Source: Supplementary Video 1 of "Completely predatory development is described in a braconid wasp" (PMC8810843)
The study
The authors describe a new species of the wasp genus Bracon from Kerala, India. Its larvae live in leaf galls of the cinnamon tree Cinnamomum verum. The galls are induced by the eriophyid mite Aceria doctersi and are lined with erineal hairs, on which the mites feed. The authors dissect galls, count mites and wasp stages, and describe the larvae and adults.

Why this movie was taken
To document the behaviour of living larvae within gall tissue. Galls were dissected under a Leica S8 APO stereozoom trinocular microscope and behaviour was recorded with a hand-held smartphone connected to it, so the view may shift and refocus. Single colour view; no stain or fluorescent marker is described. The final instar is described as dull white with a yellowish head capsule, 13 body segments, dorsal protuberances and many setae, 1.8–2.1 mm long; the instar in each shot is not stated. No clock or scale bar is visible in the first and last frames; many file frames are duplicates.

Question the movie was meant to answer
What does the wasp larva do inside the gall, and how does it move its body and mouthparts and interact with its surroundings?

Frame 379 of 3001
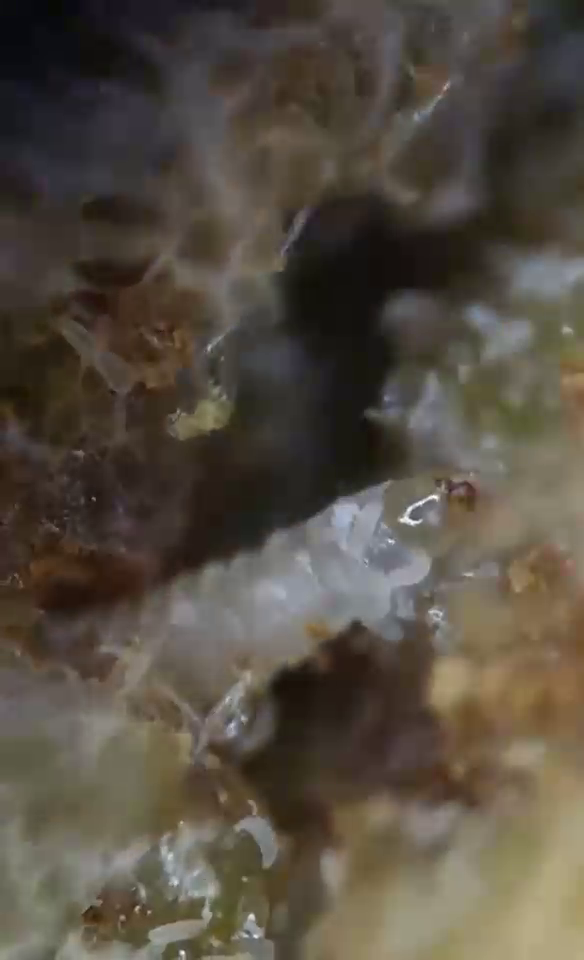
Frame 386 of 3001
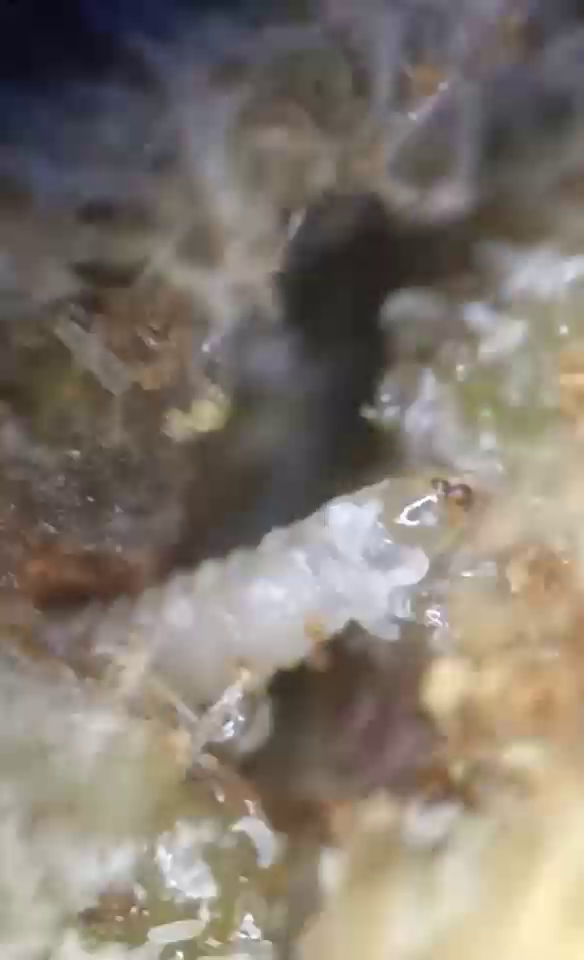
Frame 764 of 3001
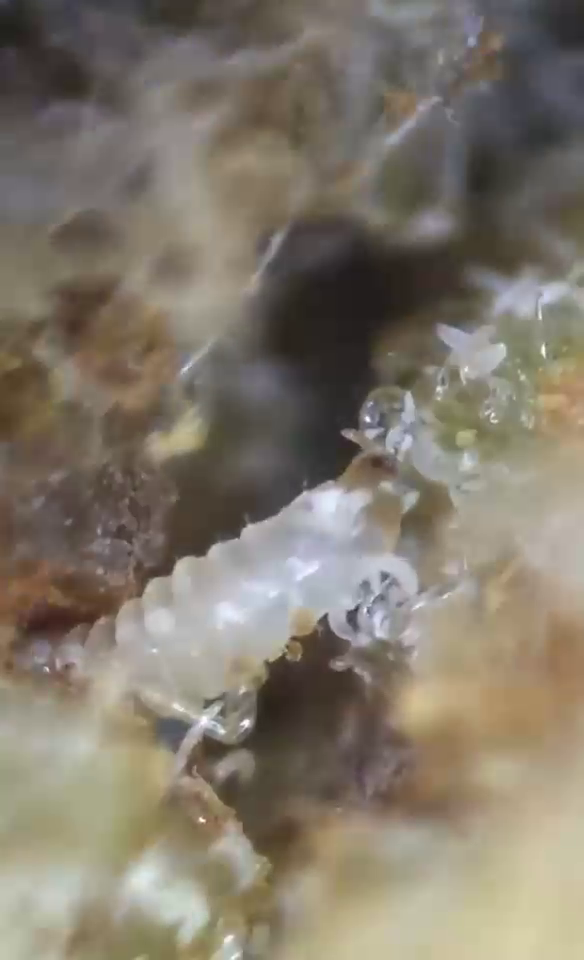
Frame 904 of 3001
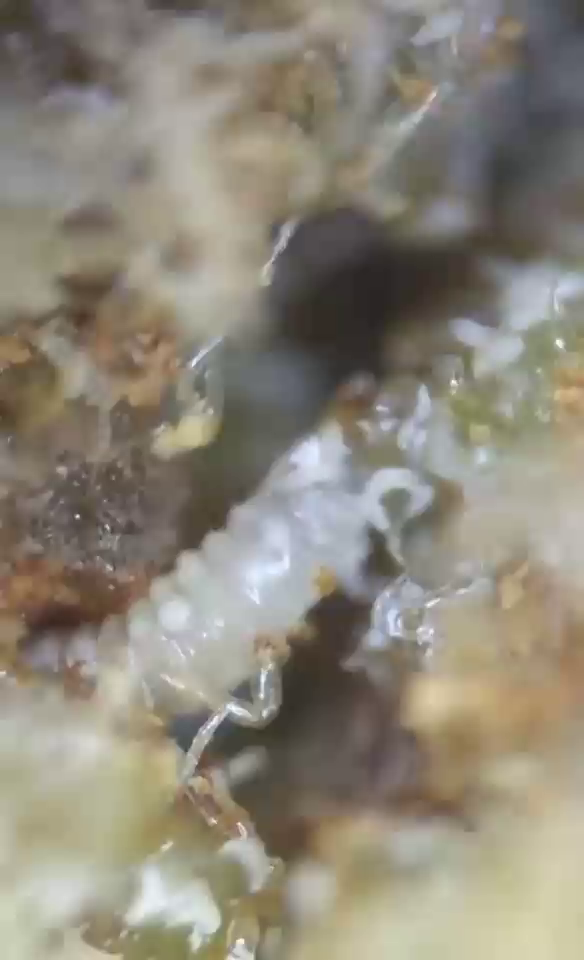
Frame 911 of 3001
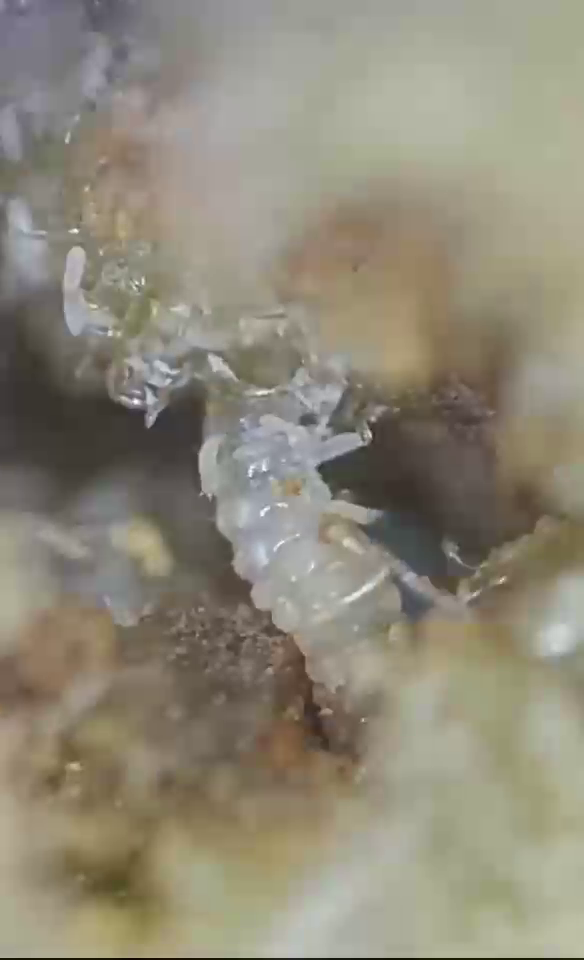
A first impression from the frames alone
Bracon larva pulls off and reduces a whole mite-sized body, consistent with direct predation on gall mites. Frames: an opaque, smooth, tapered body spans the gap between the dark mouthparts and the wall, its far end comes free, and its exposed part shrinks and crumples to a small wedge while held. Established knowledge: most known Bracon larvae feed externally on insect hosts, so feeding freely on many tiny mites would be a different way of life. Inference: the body is an eriophyid mite and its contents are eaten. Swallowing and single mandible strokes are not resolved.

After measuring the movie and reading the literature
Wasp larva pulls and folds a mite-sized body
In one filmed bout a wasp larva inside a leaf gall grips a pale, mite-sized body and folds it against its mouth, which fits the mite-eating its authors already report, but the small piece said to remain in its jaws belongs to the gall wall and was there before the bout began.

Most Bracon larvae feed on the outside of an insect host. The first reader proposed that this one pulls a whole mite-sized body from a gall wall and reduces it to a small wedge in its jaws. Two tests came out against the last part, and the tests of eating itself (gut contents, rearing, sharper film) cannot be run here.

First, the wedge was there before. With frames registered on the wall, a pale blob occupies the wedge's position, before the head arrives, clearly in 12 of 28 sampled earlier frames, faintly in 4, and is covered by the head in the other 12. Second, the wedge stays put. A template of it lies within 3 px of the same wall position in 35 of 39 kept frames from 667 to 895; the four misses are frames where the head covers it. Meanwhile the mouthparts move about 27 px between 739 and 763. The wedge is most likely wall material that the head hid and then exposed. The early frames are blurred, so its shape could not be matched. By contrast, the white lump in the jaws in the second view appears, by eye, to travel with the head.

What remains is one bout of one. At 571-601 an opaque, smooth, tapered body bridges the mandibles and the wall, with 35-37 px exposed at first. Its bridge is lost between 631 and 637, a pale piece then stands against the mouthparts, and after about 673 it cannot be told from them. The shortening is not steady: about 20-25 px at 607-619, about 30 px at 631. Four free mite-like bodies in the same view are 58-75 px long and similarly wide.

A mite is the best reading of what was seized. The body is opaque, while erineal hairs nearby are glassy, and the paper's Fig. 3e shows a similar white body at the jaws, labelled as a mite. But no legs, rings, swallowing or gut filling are visible. A pulled hair, or a mite gripped and not eaten, is not excluded.

Predation on gall mites is the headline of the source paper, which cites this video for hunting with sickle-shaped mandibles at 5-7 mites per minute, and shows sequential images and lower mite counts in attacked galls. All five figures were opened; Figs 4 and 5 show only the adult. The nearest other paper, on Bracon garugaphagae, describes larvae preying on psyllid nymphs in galls before eating gall tissue.

So the biology is already in the source. This check adds only a correction: one bout shows seizure and folding of a mite-sized body, not its visible reduction to a held remnant.

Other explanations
1. An erineal hair is pulled, folds and is released: about 15%. For: the larva is working among wall structures, and jagged, clear-stranded material is there afterwards. Against: the bridging body is opaque, smooth and thick.
2. A mite is gripped and folded but not eaten: about 20%. For: exposed length partly recovers at 631; disappearance at 673 may be hiding behind the mouthparts; a white lump in the second view stays in the jaws for about 500 file frames without vanishing. Against: nothing visible at the mouthparts is clearly the body after about 673.
3. Focus, exposure or view effect: about 5%. Such jumps exist, but the bridge is lost across frames 625-637 registered at 0.98.
4. The wedge is the uneaten remnant of the body: now about 5%. Its place was occupied before the head arrived. Not excluded entirely, because the early frames are out of focus and shape could not be compared.

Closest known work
Nearest: PMC8810843 (source, opened): the same claim from the same movie. Left as new: only the correction that this bout does not show a held, shrunken remnant; no new biology.
PMC4927123 (opened at passages): Bracon garugaphagae larvae seek out, bite and eat psyllid nymphs in leaf galls in Kerala. Same: free predation on several prey in a gall by a Bracon larva. Differs: insect prey, followed by plant feeding confirmed from gut contents. It also mentions other predatory braconines, on ants.
Aprostocetus (Eulophidae) on Eriophyes ribis is known here only as cited in the source; searches did not find the original.

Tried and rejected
Automatic pale-object area and centroid: rejected, because exposure changes it, it merges with the wall and its small region constrains the centroid. Darkest-brown mouthpart tracker: locks onto the dark gap outside 709-781 and is not used there. A second wedge template (frame 853) gave weaker matches before 715 (0.66-0.83) but the same position in nearly all exposed frames from 667 on. Whether the lump in the jaws travels with the head in the second view was judged by eye only. Sizes in micrometres were not claimed, as the movie has no scale bar. The idea that the wedge was an uneaten remnant was largely dropped after a check.

